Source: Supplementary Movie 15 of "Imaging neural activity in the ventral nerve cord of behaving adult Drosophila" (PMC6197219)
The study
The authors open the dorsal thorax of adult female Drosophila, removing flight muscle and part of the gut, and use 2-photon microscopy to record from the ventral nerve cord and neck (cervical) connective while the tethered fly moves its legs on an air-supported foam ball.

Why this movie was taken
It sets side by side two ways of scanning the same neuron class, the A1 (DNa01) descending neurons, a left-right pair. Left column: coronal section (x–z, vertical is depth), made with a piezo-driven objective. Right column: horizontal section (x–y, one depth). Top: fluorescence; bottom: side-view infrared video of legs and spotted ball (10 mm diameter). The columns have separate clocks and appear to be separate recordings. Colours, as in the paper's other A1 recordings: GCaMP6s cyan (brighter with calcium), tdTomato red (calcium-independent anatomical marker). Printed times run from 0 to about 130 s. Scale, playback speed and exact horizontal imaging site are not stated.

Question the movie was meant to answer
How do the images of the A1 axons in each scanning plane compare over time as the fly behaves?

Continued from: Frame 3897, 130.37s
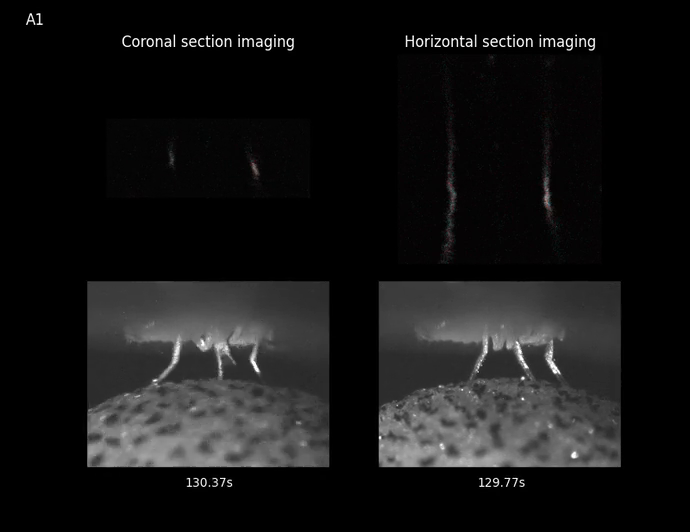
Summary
A1 (DNa01) neurons carry commands from the brain to the ventral nerve cord, and paired recordings link left-right differences in their firing to turning (PMC12279373). Here GCaMP6s relative to tdTomato reports calcium, while shared changes report tissue movement. Both flies stood at first. In the horizontal fly, both axons gained calcium at about 14.0 s, just before a push on the ball. One kept rising before walking at about 20–27 s and led through it. The bias passed to the other axon as that walk ended, and returned around the next bout, at 40–46 s. The coronal fly showed one-sided calcium around 44–47 s. Both flies walked near 50 s, and the leading axons' ratios fell over one to two seconds as they stopped. Activity became bilateral in both flies around 65–67 s. Later bouts were one-sided or bilateral, and in the horizontal fly the bias switched axons between 95 and 101 s. At 63.07 s the coronal fly walked while one axon lost calcium, so A1 probably modulates walking rather than driving every step. The last coronal bouts began from near-balanced ratios; the horizontal fluorescence image is held from 128.60 s.

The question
The movie answers it partly. Coronal sections keep both A1 axons visible as compact spots that move sideways or deeper with the cord, as at 25.1, 47.36, 62.37, 68.00 and 127.5 s, so their ratios can still be compared. Horizontal sections show long stretches of axon, but the cord's movement kinks them (14.70, 62.78 s) or takes them out of the plane (44.58, 50.18, 52.98, 56.71 s), often just when activity should change. The coronal plane therefore tracks calcium more continuously, losing detail along the axon. The comparison covers one recording per plane: they appear separate, behaviour differs, and signals are often dim.

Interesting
First, the A1 bias switches sides, most clearly in the horizontal fly at 25–28 s and 40–43 s, when one axon's ratio rises as the other's falls with both in view, and again at 98–101 s. In the first two cases the new leader's rise started before the next walk or as one ended. This could reflect preparation for, and changes in, steering. I am fairly sure of the switches but not of their meaning. Tracking ball rotation on all axes would test it, as would activating one axon optogenetically.

Second, calcium at rest is not fixed. One coronal axon stood at a ratio of about 1.1 for the first 40 s, 0.4 at 74–82 s, 0.7 at 94–100 s and 0.3 at 108–117 s, with tdTomato nearly constant, and a horizontal axon stayed raised at 28–38 s. Indicator decay or bleaching would not rise again, so tonic drive that holds a posture or turn bias is plausible. Confidence is moderate; electrophysiology during standing would decide.

Third, the cord moved or vibrated with the legs planted (9.6 s and 119–121 s, horizontal; 25.1 and 127.5 s, coronal). Gut, abdominal or unseen muscle contractions could push it. I am fairly sure of the displacement but unsure of its source. Imaging the gut and abdomen simultaneously, or silencing their motor neurons, would test this.

